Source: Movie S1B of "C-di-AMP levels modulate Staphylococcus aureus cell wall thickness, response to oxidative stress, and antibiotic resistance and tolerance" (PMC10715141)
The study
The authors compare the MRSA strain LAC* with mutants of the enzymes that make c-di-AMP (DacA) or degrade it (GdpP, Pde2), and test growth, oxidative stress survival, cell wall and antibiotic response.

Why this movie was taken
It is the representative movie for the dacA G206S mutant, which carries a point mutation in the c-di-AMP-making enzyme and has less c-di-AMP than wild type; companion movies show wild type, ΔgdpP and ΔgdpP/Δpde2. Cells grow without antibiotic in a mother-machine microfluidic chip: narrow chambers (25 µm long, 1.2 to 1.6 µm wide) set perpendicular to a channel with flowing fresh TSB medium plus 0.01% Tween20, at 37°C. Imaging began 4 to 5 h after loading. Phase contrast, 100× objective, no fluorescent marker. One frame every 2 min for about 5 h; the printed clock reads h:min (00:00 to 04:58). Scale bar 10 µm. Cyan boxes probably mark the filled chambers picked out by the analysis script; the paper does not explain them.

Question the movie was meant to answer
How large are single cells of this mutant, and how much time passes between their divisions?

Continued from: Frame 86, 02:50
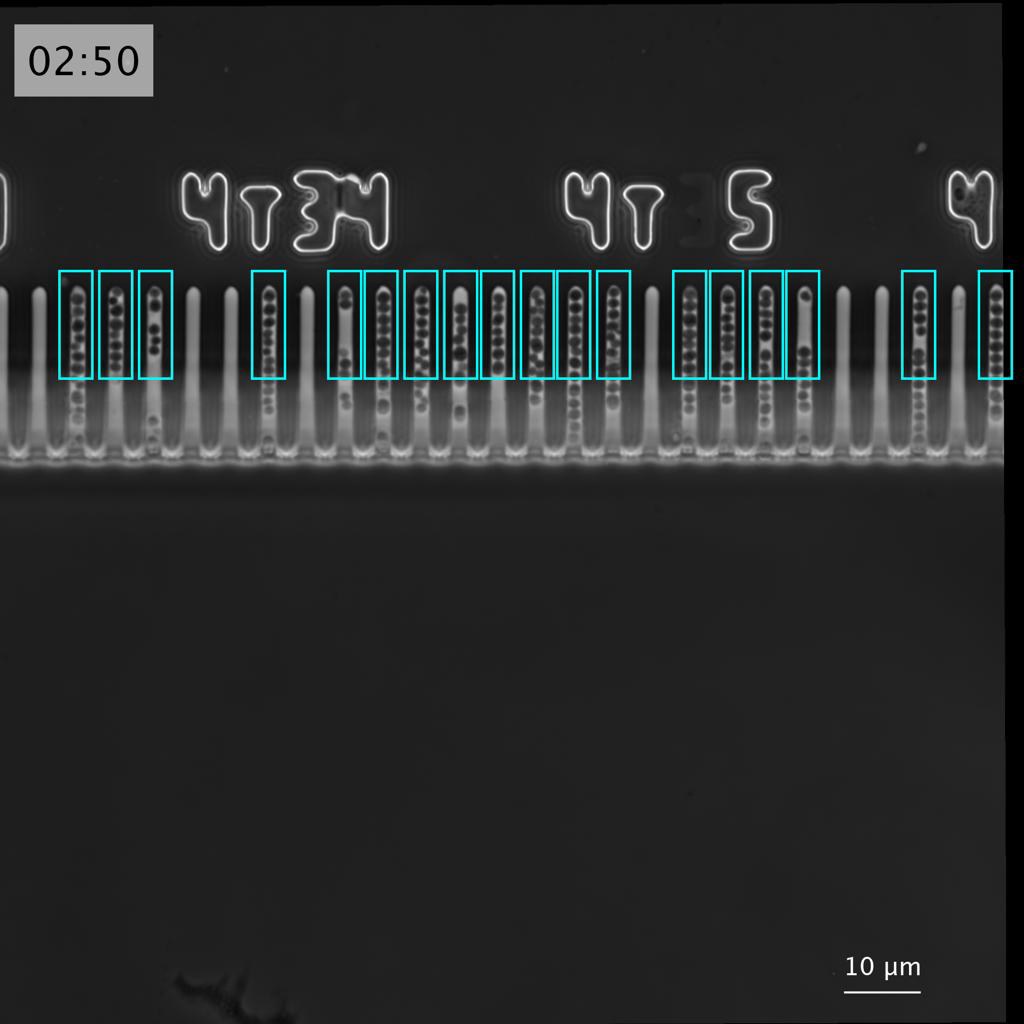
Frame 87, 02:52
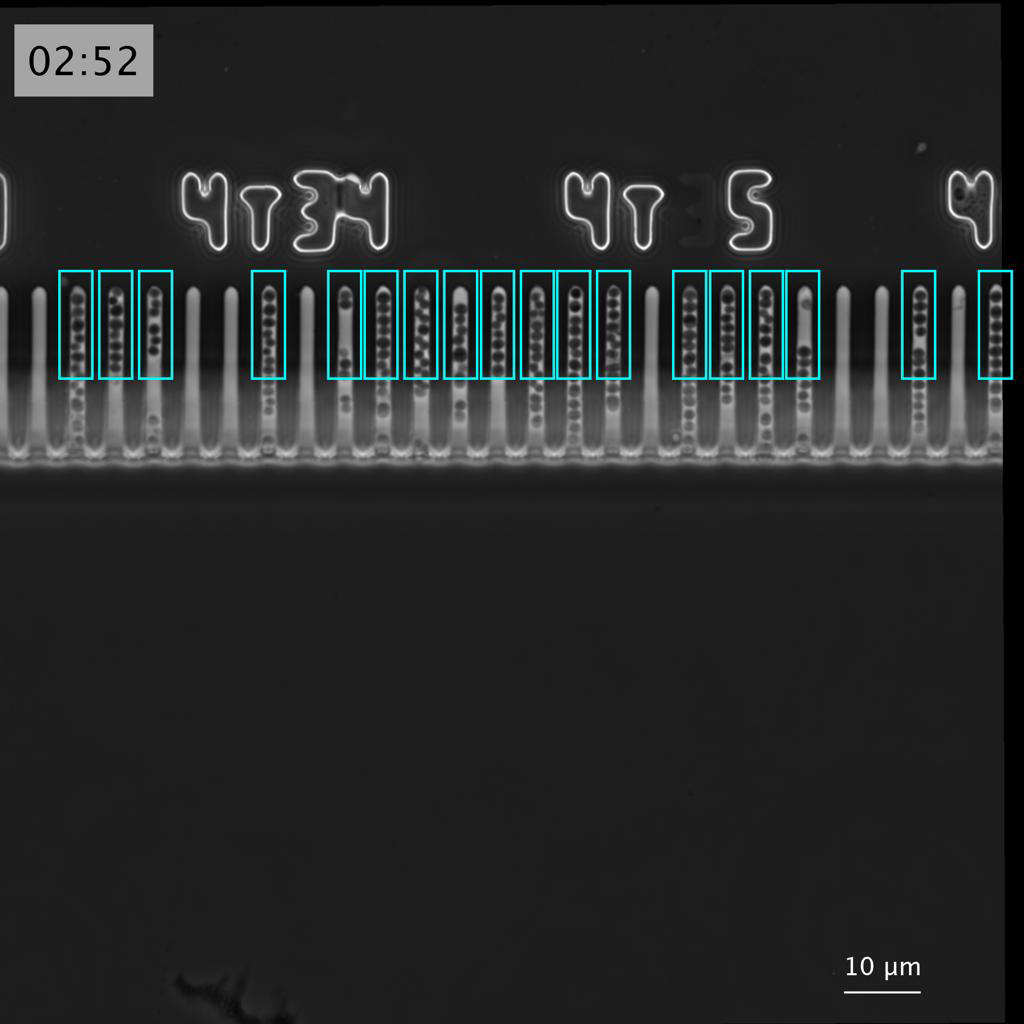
The isolated coccus in the fourth chamber of the group of four has probably lost its contents. Within 2 min the dark, uneven cell at the closed end has become a smaller, much paler body, as expected when a wall fails and dense cytoplasm leaks out. I suggested it might be splitting, but no pair of daughters appears and the file below gains no obvious cell, so lysis now fits better, as it did for the cells that paled in the group of eight. Loss of focus, or one daughter slipping away, remains possible. Low c-di-AMP could raise turgor and strain the wall, but these cells alone cannot show that, and most neighbours stay dense.

In the third chamber, a coccus just beyond the closed-end pair has split into smaller, offset cells, continuing a round that began with that pair by 02:42. The previous round was visible by about 02:22, which puts successive rounds some 20 to 30 min apart. That is a chamber-level estimate, not a tracked interval for one cell.

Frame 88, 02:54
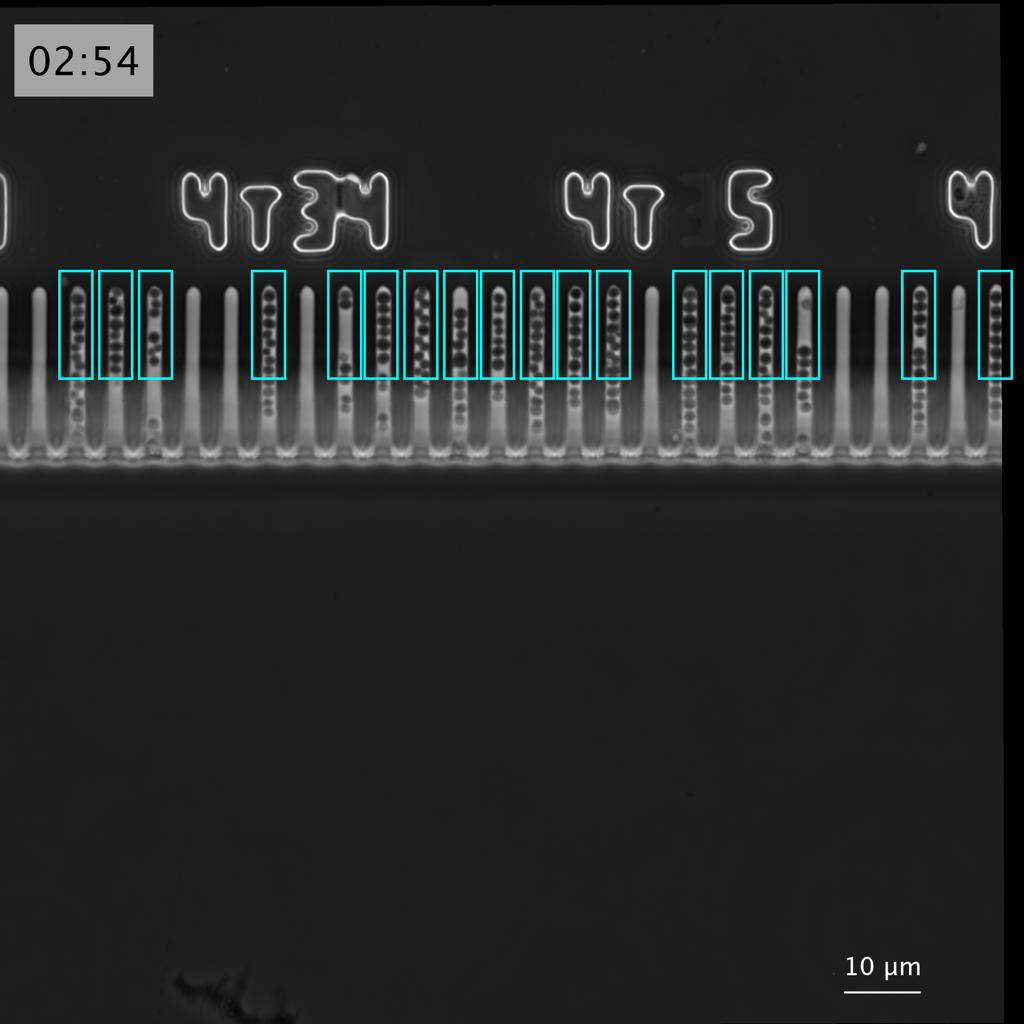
The outer ends of the lineages are being rearranged and stripped of cells, while cocci near the closed ends mostly stay in place. In the seventh chamber of the group of eight, the file lost about three cells nearest its mouth within 2 min, yet its two closed-end cocci did not move. Near-mouth cells also vanished from the chamber just before that group. Such patchy loss fits loosely held cells sliding out or being caught by channel flow, because growth should shift a file far less in 2 min.

The fifth chamber's crowded file loosened, and a touching pair now lies beyond it where no cell was. An outermost coccus probably slid outward and split, or was already septated.

The first chamber's closed-end pair keeps the size and contact it has had since before 02:00, while other lineages divided. It may have stalled after forming a septum rather than being about to separate.

The pale body in the group of four has not regained density, which modestly favours lysis over a brief loss of focus.

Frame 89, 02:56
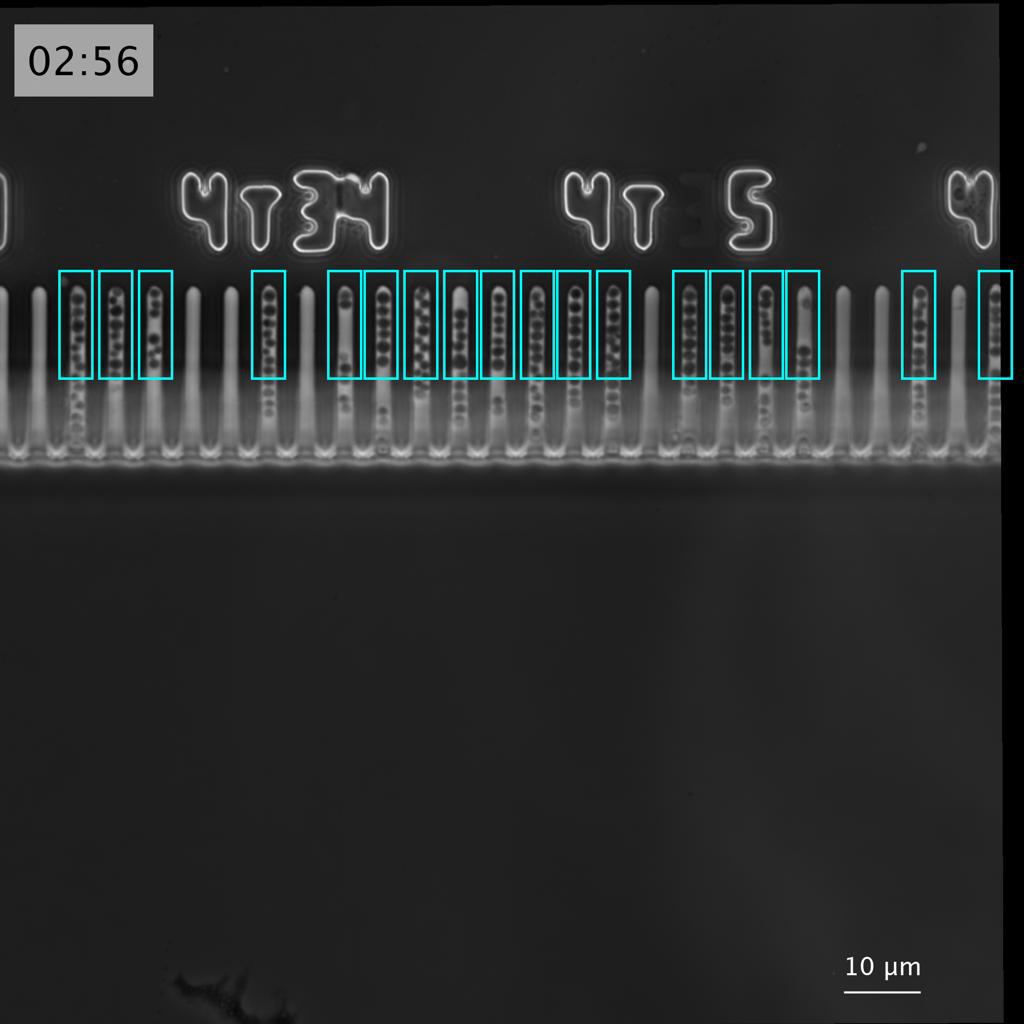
The mutant files are being pulled apart at their outer ends while division continues deeper inside. In the third chamber of the group of four, the cells nearest the closed end stay put, but a gap of several cell widths has opened beyond them. The row's last chamber gains a similar break as its outer cocci move toward the mouth, and the group's first chamber loses its outermost cells.

A pale haze now lies in the channel, strongest beside these chambers, and lowers the contrast at their mouths, so blurred bodies there cannot be read with confidence. Losses in neighbouring lineages next to that haze suggest that something passing in the channel, perhaps a clump or bubble, disturbed the flow. Growth is too slow for shifts like these.

In the second-to-last occupied chamber, spaced large cocci near the closed end have become smaller, offset cells and the gap below them has filled, so at least one mother has probably split, perhaps with some sliding.

The pale body in the fourth chamber has neither recovered nor moved, still favouring lysis.

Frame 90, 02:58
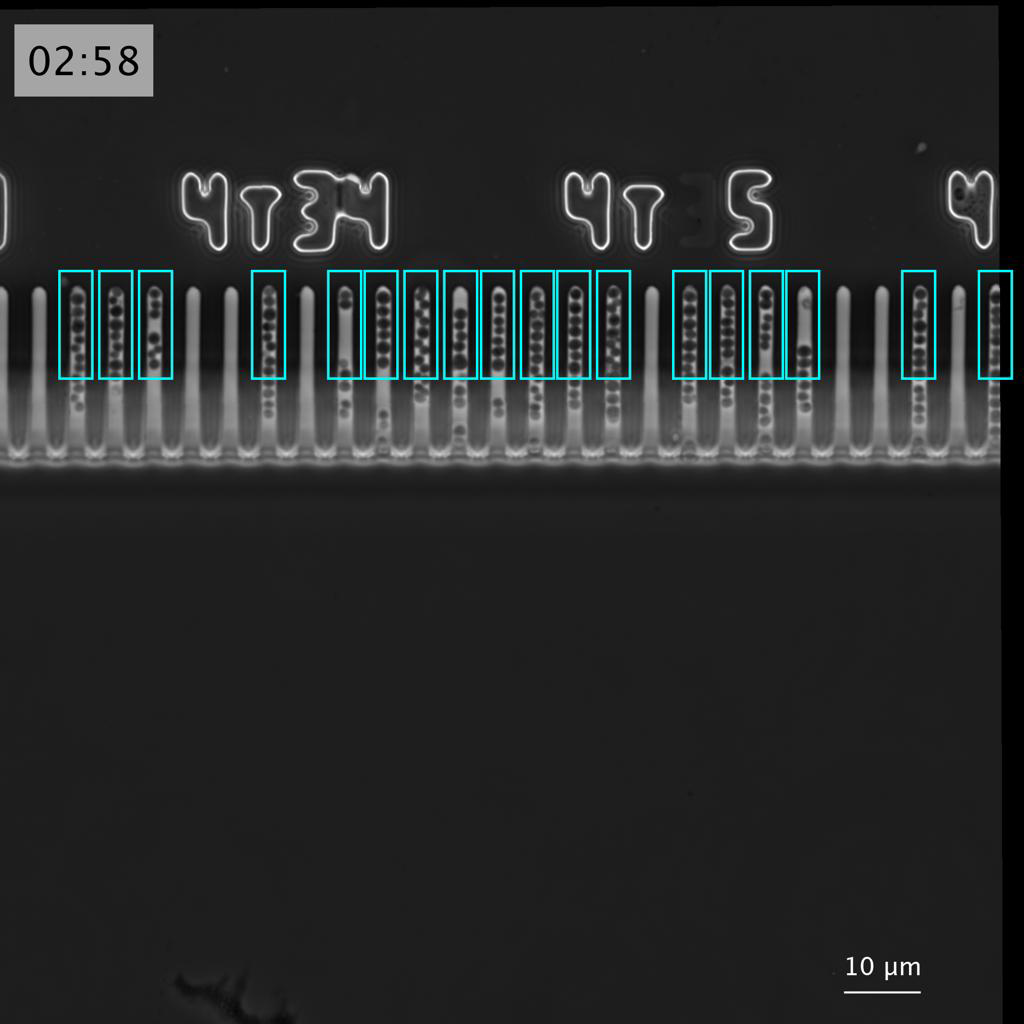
The lineages mostly hold their positions over these 2 min, so this interval shows small rearrangements rather than a new wave of division. In the row's last chamber, dense cocci again occupy the break that opened by 02:56. Regrowth could not bridge it this fast, so cells probably slid back, which means movement along a chamber is not only outward. The channel haze has cleared, and the first chamber of the group of four still holds fewer cells near its mouth than at 02:54, so that loss was real and not an effect of poor contrast.

In the third chamber of that group, the closed-end pair stays in contact and four smaller cocci lie beyond it where there were larger ones at 02:54, probably new daughters. The gap beyond them persists.

Next to it, the pale body now shows a thin, darker rim around a pale interior. That resembles an emptied wall and makes simple loss of focus less likely, although it does not show why the cell failed.

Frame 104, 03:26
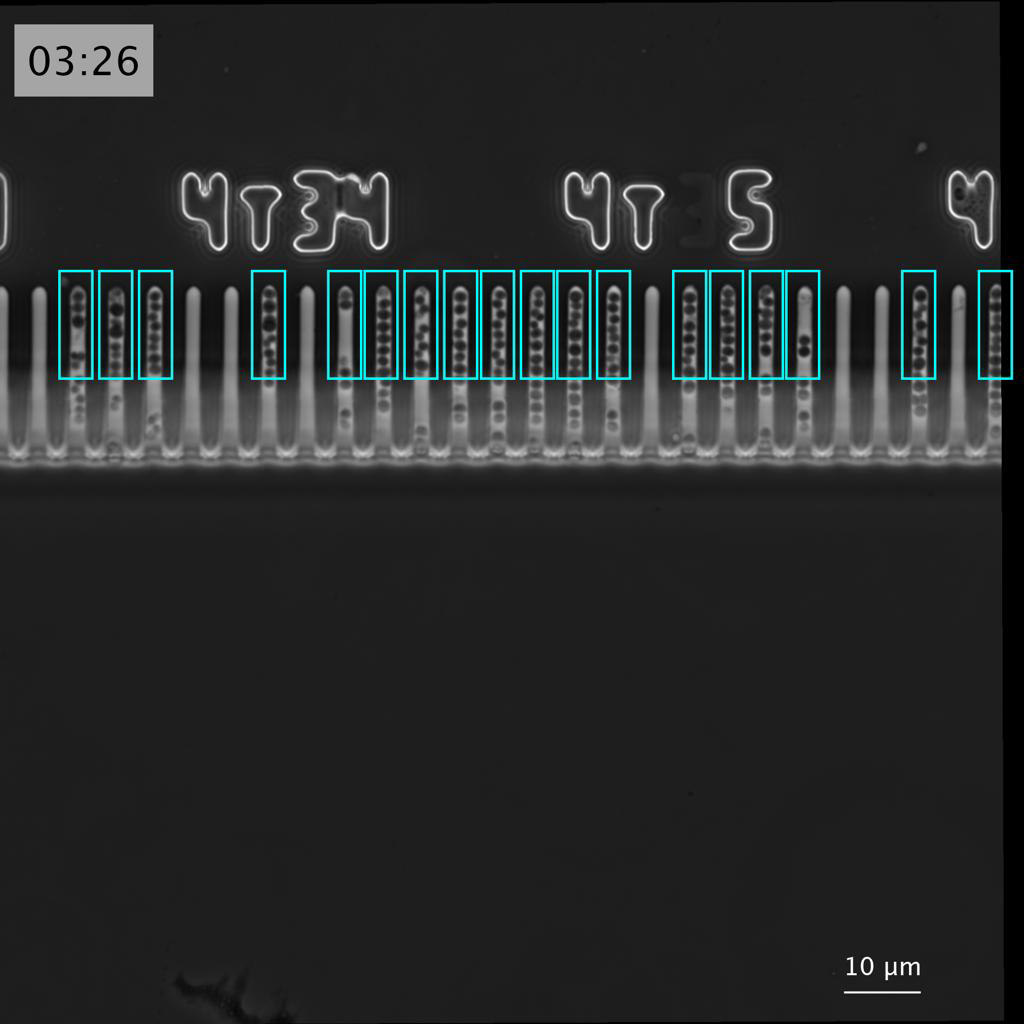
The lineages complete much of another division cycle, with slow enlargement again ending in abrupt separation. In the third chamber of the group of eight, the small, staggered cells that formed by about 02:52 grew into fewer, larger cocci by about 03:12, as some relatives left, then gave way to smaller, offset cells from 03:18. The cycle takes nearly 30 min at chamber level. Its neighbour two chambers along kept large cocci until about 03:16 and then divided too, so lineages can come briefly into step, perhaps by chance.

In the fourth chamber of that group, the closed-end gap closes gradually, the leading coccus creeping inward about 1.7 µm between 03:04 and 03:16 while cells behind it grow and split. That slow pace fits pushing by growth better than sudden sliding.

In the group of four, the third chamber's cells beyond the closed end regrew and then gave smaller daughters by 03:22. Beside them, the pale rimmed body shows no recovery over 28 min and is losing its outline, which strengthens the case for lysis, while dense cocci persist in the same chamber.

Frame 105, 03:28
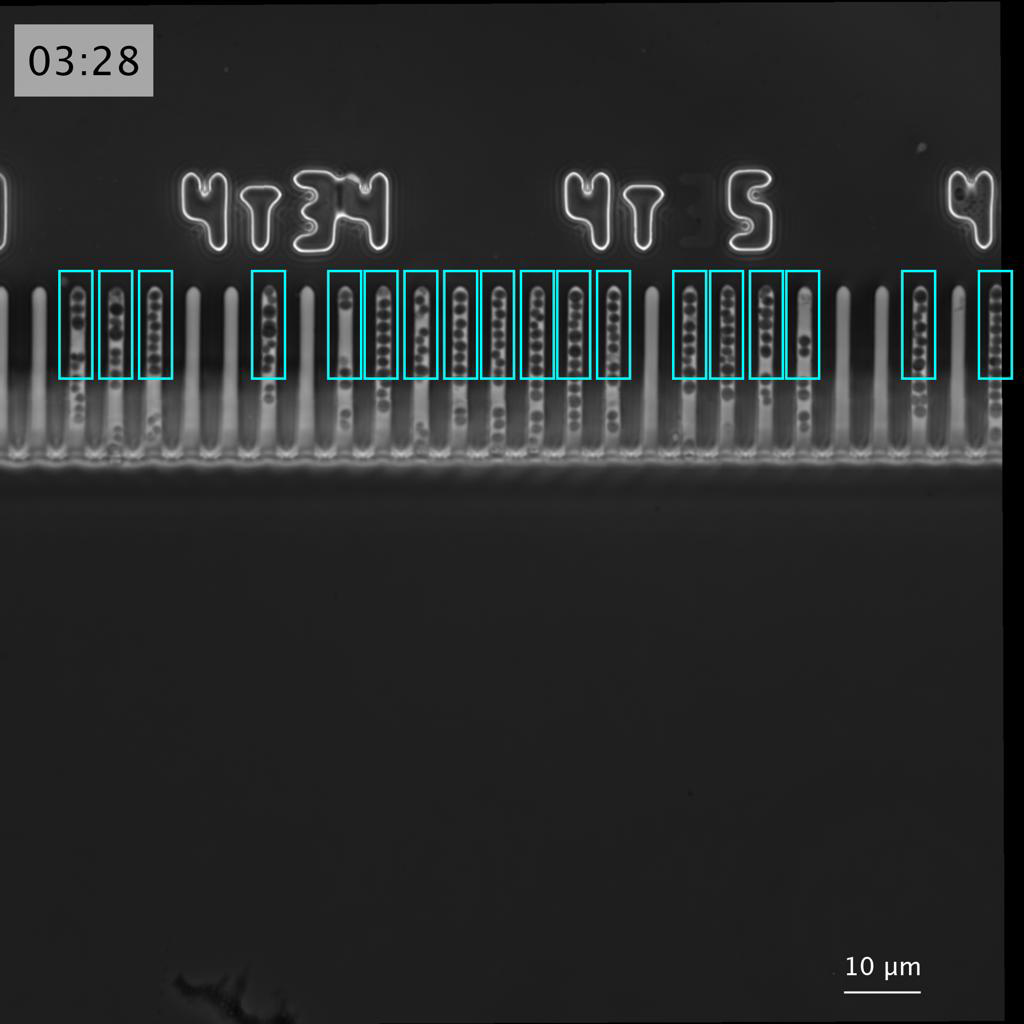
The lineages mostly hold position deep in their chambers while loose cells near the mouths are displaced or lost. In the seventh chamber of the group of eight and the third of the group of four, the bodies at the mouth disappear within these 2 min. In the fifth and sixth chambers, outer cocci lie farther toward the channel while their closed-end relatives hardly move. Growth would barely lengthen a file in this time, so loose sliding and channel flow remain the likelier causes.

In the third chamber of the group of four, a coccus beyond the gap now looks like two smaller, offset cells, probably newly separated daughters. Cells about to be flushed out can therefore still divide, so leaving a chamber does not imply poor health.

Beside them, the pale body remains unrecovered while the dense touching cocci farther along keep their size and contact. Lysis there, if that is what happened, has not spread.

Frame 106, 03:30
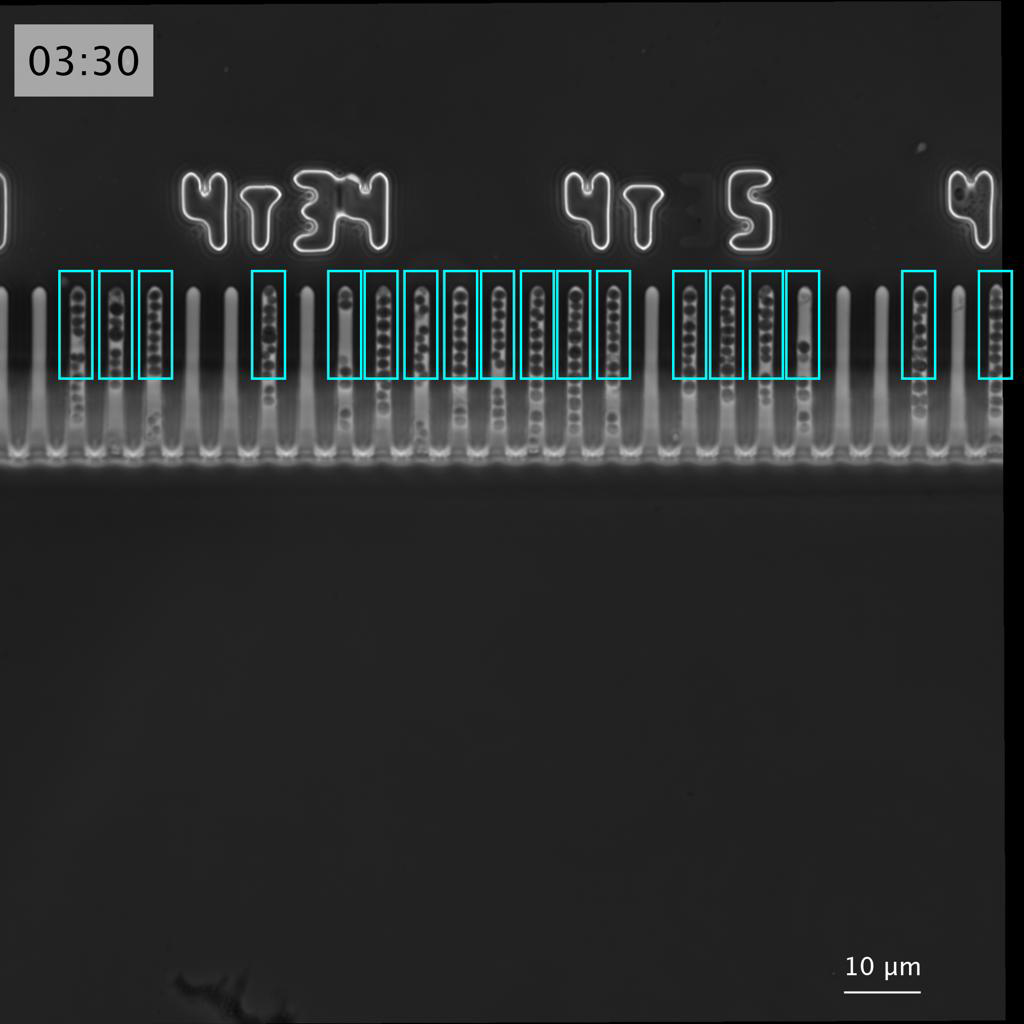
A second coccus in the same chamber as the pale remnant has probably lysed. At 03:28 the fourth chamber of the group of four held two dense, touching cocci. Two minutes later one is still dark, but its partner on the channel side has become a smaller, much paler body. This speed suits a wall rupture that spills dense cytoplasm, and nearby cells stay dark, so general defocus or the faint haze in the channel is unlikely to explain it. My remark that lysis had not spread in this chamber no longer holds, although neither lysis need have caused the other.

In other work, *S. aureus* lacking DacA grows poorly in rich medium, probably because of excessive osmolyte and amino acid uptake (PMC5836111). Low c-di-AMP may act similarly here, perhaps at a weak septum. Against that simple view, the same G206S change reduced autolysis in bulk tests of other strains (PMC3754961).

In the neighbouring third chamber, the large coccus before the gap is now two smaller cells, so it has probably divided. Outer cocci in the group of eight's fifth chamber slid inward, confirming loose movement both ways.

